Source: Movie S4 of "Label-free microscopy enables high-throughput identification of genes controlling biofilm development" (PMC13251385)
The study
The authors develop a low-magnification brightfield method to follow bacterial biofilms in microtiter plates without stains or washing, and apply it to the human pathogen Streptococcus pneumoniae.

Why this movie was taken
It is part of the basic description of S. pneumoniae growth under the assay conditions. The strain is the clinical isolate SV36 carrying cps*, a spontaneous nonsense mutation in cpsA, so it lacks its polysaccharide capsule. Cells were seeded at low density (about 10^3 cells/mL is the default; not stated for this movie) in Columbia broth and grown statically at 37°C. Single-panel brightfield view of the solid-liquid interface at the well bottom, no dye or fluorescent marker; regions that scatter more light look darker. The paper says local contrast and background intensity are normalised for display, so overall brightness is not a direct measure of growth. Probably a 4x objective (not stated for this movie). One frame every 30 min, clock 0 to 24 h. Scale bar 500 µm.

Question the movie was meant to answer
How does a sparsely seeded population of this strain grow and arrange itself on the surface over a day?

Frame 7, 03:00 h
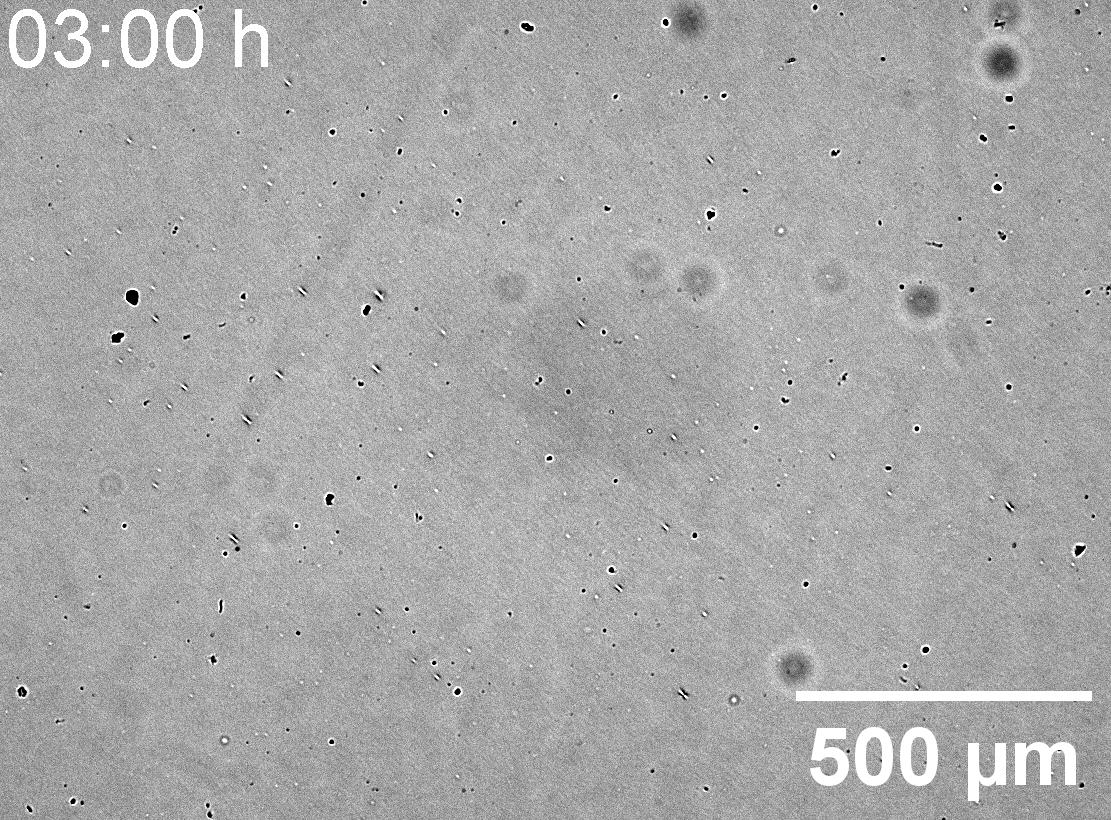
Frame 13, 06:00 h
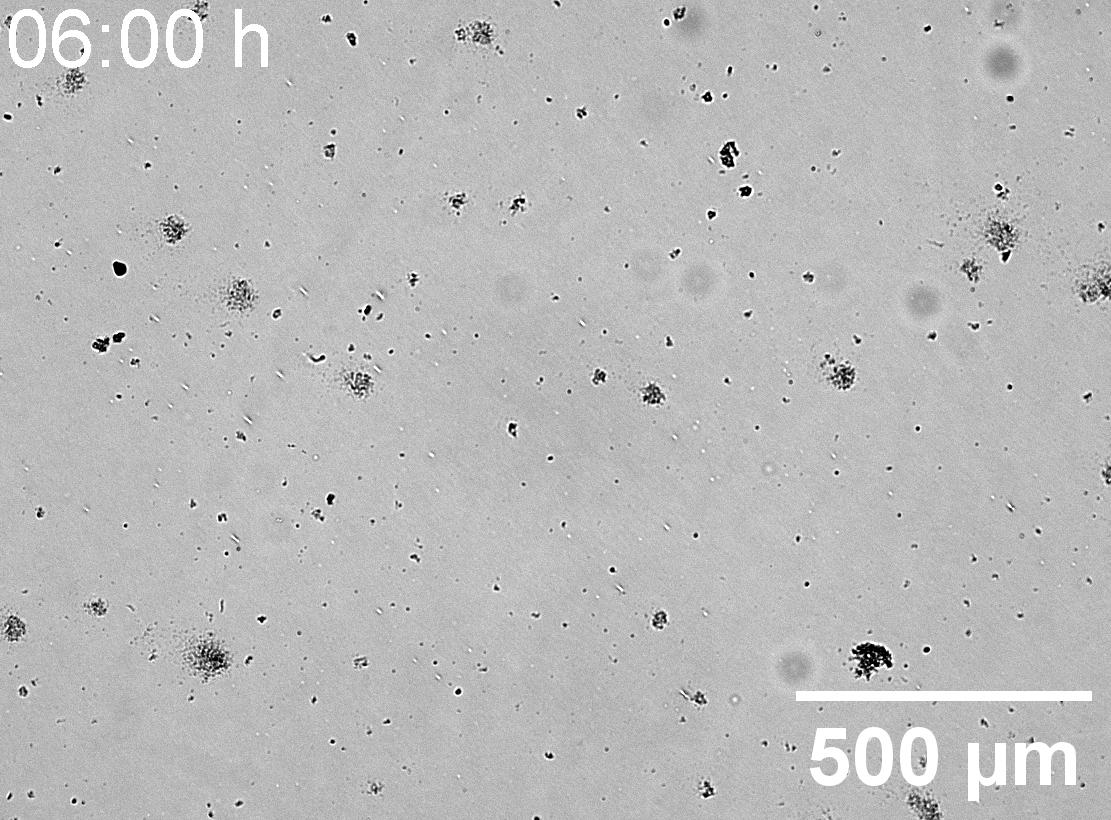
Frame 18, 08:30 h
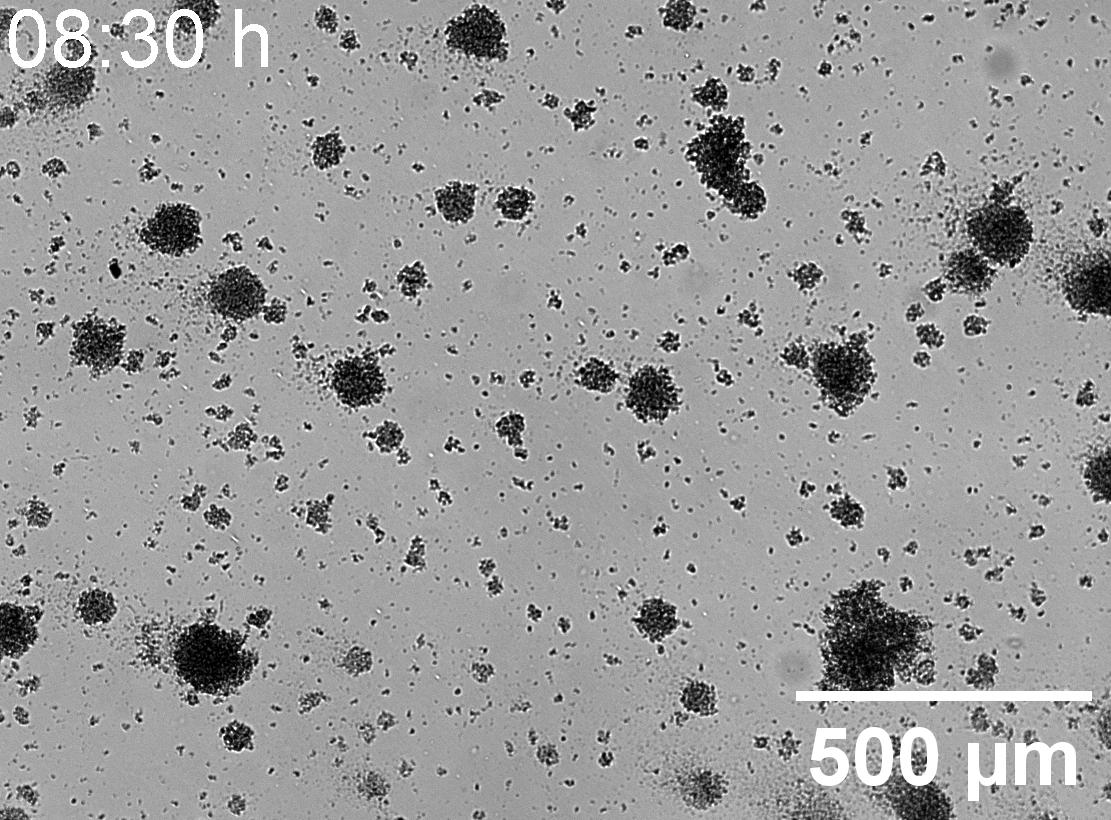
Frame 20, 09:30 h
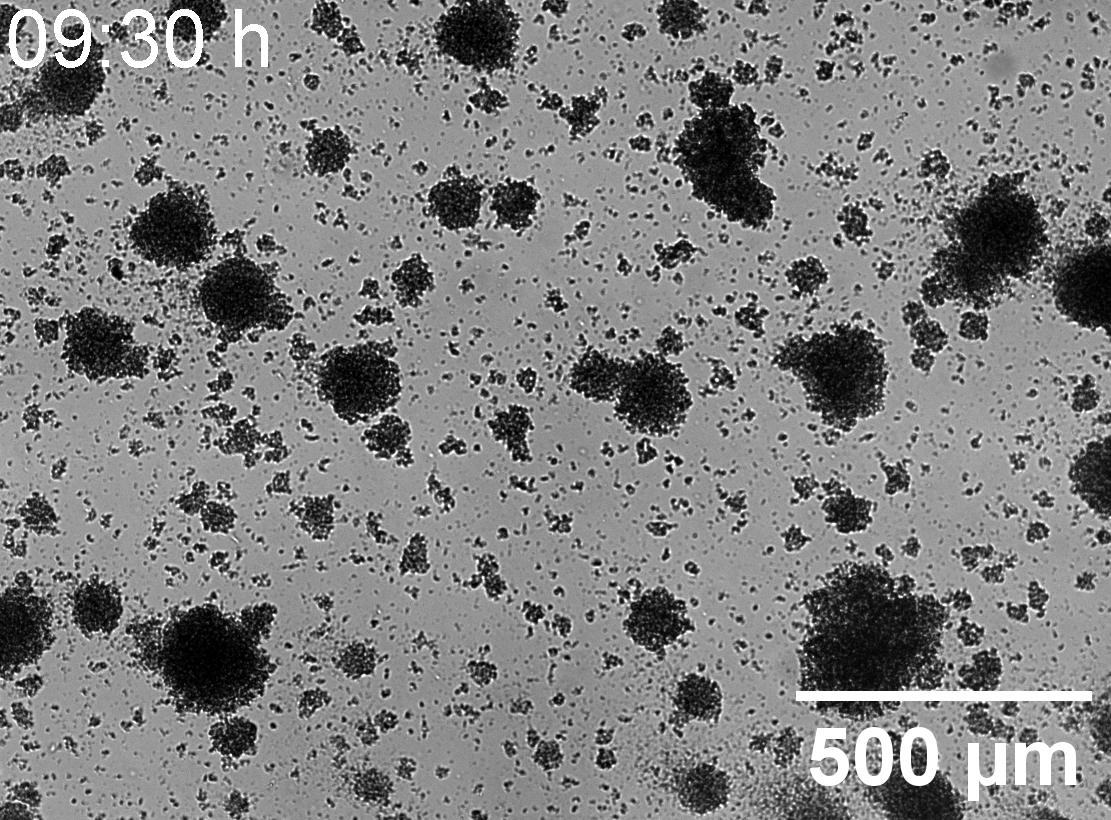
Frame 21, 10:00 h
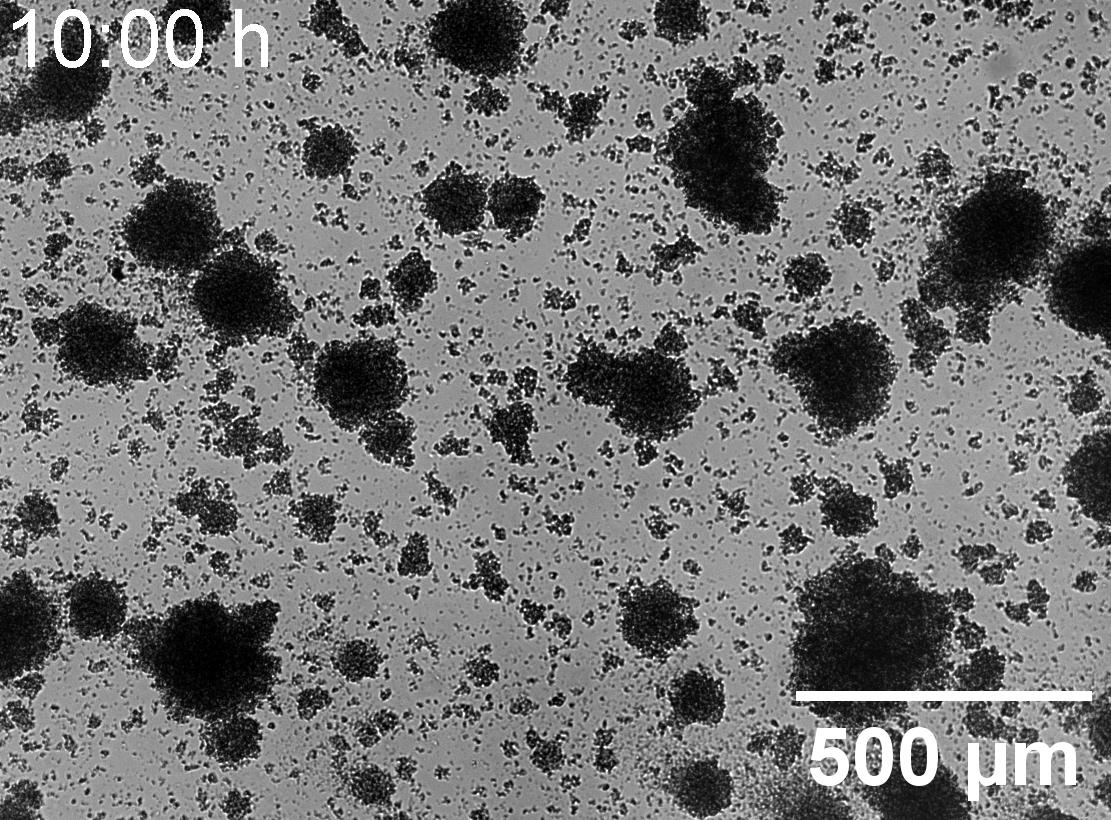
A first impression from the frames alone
Two colony types side by side: rough, coherent clumps that shed little, and round colonies with loose haloes. Between 6:00 and 8:30 h the two ready-made clumps are dark, coarse-grained, irregular in outline and almost free of loose grains. Several round colonies of similar age carry obvious haloes. After 9:30 the clump above the scale bar becomes the broadest mass but keeps a paler, granular interior, while narrower round mounds become uniformly dark. This fits a flatter mass against taller domes. One well may therefore hold cells that differ in daughter separation or adhesion, for example long-chain or hyperadhesive variants or phase variants. Alternatively, being founded as an aggregate may set the later form. The notes record the arrivals but not this lasting difference in texture and shedding.

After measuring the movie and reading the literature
Five tight colonies among looser, haloed neighbours
In one well of capsule-free pneumococcus, 5 of 24 tracked colonies stayed dark and tight while 17 of the other 19 loosened by 6.5 h, and arriving as a ready-made clump did not decide which did so.

What could not be tested comes first: there is one SV36 well, no height data, no re-plating, no chain-length measurement, and I did not see the picture of Fig S4. The cause is therefore open.

Within this well the contrast the first reader noticed is partly real. The clump above the scale bar and the lobed clump appear abruptly at 3:30 h and grow as tight clusters. The lower-left colony starts as dark, then opens into fine grains with a halo, mostly to its left. Of 24 colonies tracked to 6:30 h, 17 of 19 ordinary ones lose at least 18 units of peak darkness, whereas 5 of 5 coherent ones, including the two clumps, lose at most 9. At 7:00 h the two named clumps have the fewest loose grains of the 24, 9.8 and 10.8 per 10^4 µm2 against a median of 32 for the 19.

Several measurements narrow this. At 6:00 h grain counts do not separate the groups, and the scale-bar clump is slightly above the median. By 7:00 h the haloed colonies have partly darkened again. Darkness and halo are only weakly related in an automatic set of 34 objects (p=0.084), where 4 pass both cuts. Outline solidity overlaps, and an earlier halo score did not separate the types. Three of the five coherent colonies were chosen by eye.

Arrival does not sort the colonies. All five later-arriving clusters of 115-234 µm2 loosened, and two coherent colonies grew from specks present at 1:30 h. Time on the surface and size influence halo density without explaining why the largest colony has the fewest grains.

Flat mass versus tall dome is not established. Only one of the two clumps is pale late, it was second darkest at 8:30 h, and the display is locally normalised.

In D39Δcps 2 of 47 objects and in ΔcbpA 0 of 29 meet the numeric criterion at 7:00 h; the D39 ones look like chain tangles. ΔlytB looks coherent throughout, and the authors propose chaining. Incomplete separation or stronger adhesion in some founders is thus a reasonable inference, not a result.

The paper compares such features between mutants, not within a well. The nearest papers I opened are the source itself and PMC4807362 on aggregate-seeded Pseudomonas biofilms. What is left as new is a small, unreplicated, within-well difference in looseness that is not set by mode of arrival. Scoring founders across replicate SV36 wells and re-plating both kinds would decide whether it is inherited.

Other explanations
1. Founding as an aggregate sets later form. For: both named clumps, and probably the left one, appeared suddenly at 3:30 h. Against: 5 of 5 later arrivals loosened; 2 of 5 coherent began as specks. Those later arrivals came 1-1.5 h after the clumps, so an effect of arrival at one time is not excluded. Sole cause 0.08.
2. One continuous spread of looseness, with no types. For: continuous darkness below 145, 5 colonies only, weak correlation in the automatic set. Against: the two clumps named beforehand are the 2 lowest of 24 in grains at 7:00 h. 0.3, compatible with a difference in cohesion.
3. Residence time. For: among the 19 others, early settlers have more halo (median 36.9 against 28.2; rho -0.44, p=0.057). Against: 2 coherent colonies are early settlers. 0.12 as main cause.
4. Colony size. For: halo against area rho 0.69 at frame 13; two coherent colonies are small. Against: the scale-bar clump is the largest at frame 15 (8157 µm2) and has the fewest grains.
5. Display. Local contrast normalisation by local averaging is in Methods and could flatten a wide mass; about 0.5 for the pale interior. Flat mass versus tall dome is untested. For the grain counts, display or focus is unlikely (0.08), since grains are sharp near both types.
6. Weak flow or tilt: haloes are denser on the left in 18, 19, 18 and 20 of 24 colonies at frames 13-16. It may shape haloes; flow was not measured.
7. Debris core: an inert particle exists at (119,268); none is visible in the two clumps.

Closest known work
Nearest opened: PMC13251385 (source). Same: ΔlytB colonies are coherent with few interstitial cells. Differs: whole-mutant effect in D39; left as new is a mix of such looks among colonies of one unmutated SV36 well, in a single movie.
PMC4807362 (opened, selected passages): Pseudomonas aeruginosa biofilms seeded by aggregates and single cells; aggregate fitness depends on competition and height. Same: mixed seeding. Differs: species and measure; here arrival did not predict looseness.
Abstract only: PMC4774936 (simulated aggregate spreading affects fate); PMC4898793 (colony variants from pneumococcal biofilms); PMC10602874 (pneumococcal phase variants differ in biofilm thickness); PMC4633669 (LytB separates daughters); PMC2920850 (PsrP and aggregation).

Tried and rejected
Pixel-fraction halo score: did not separate the types; it counts edge fringes, so I replaced it with grain counting after seeing this, a choice made post hoc. Areas in a check used a wrong scale and are not cited; later calls use about 1.69-1.70 µm/px from the displayed bar. One track, (680,14), was lost in a defocused spot and is excluded from the 24. Aggregate founding as sole cause: rejected. Height from grey level: rejected, display clipped and locally normalised. Rougher outline: not supported by solidity. Absence in D39Δcps and ΔcbpA is weak evidence, as backgrounds are denser and chains differ.

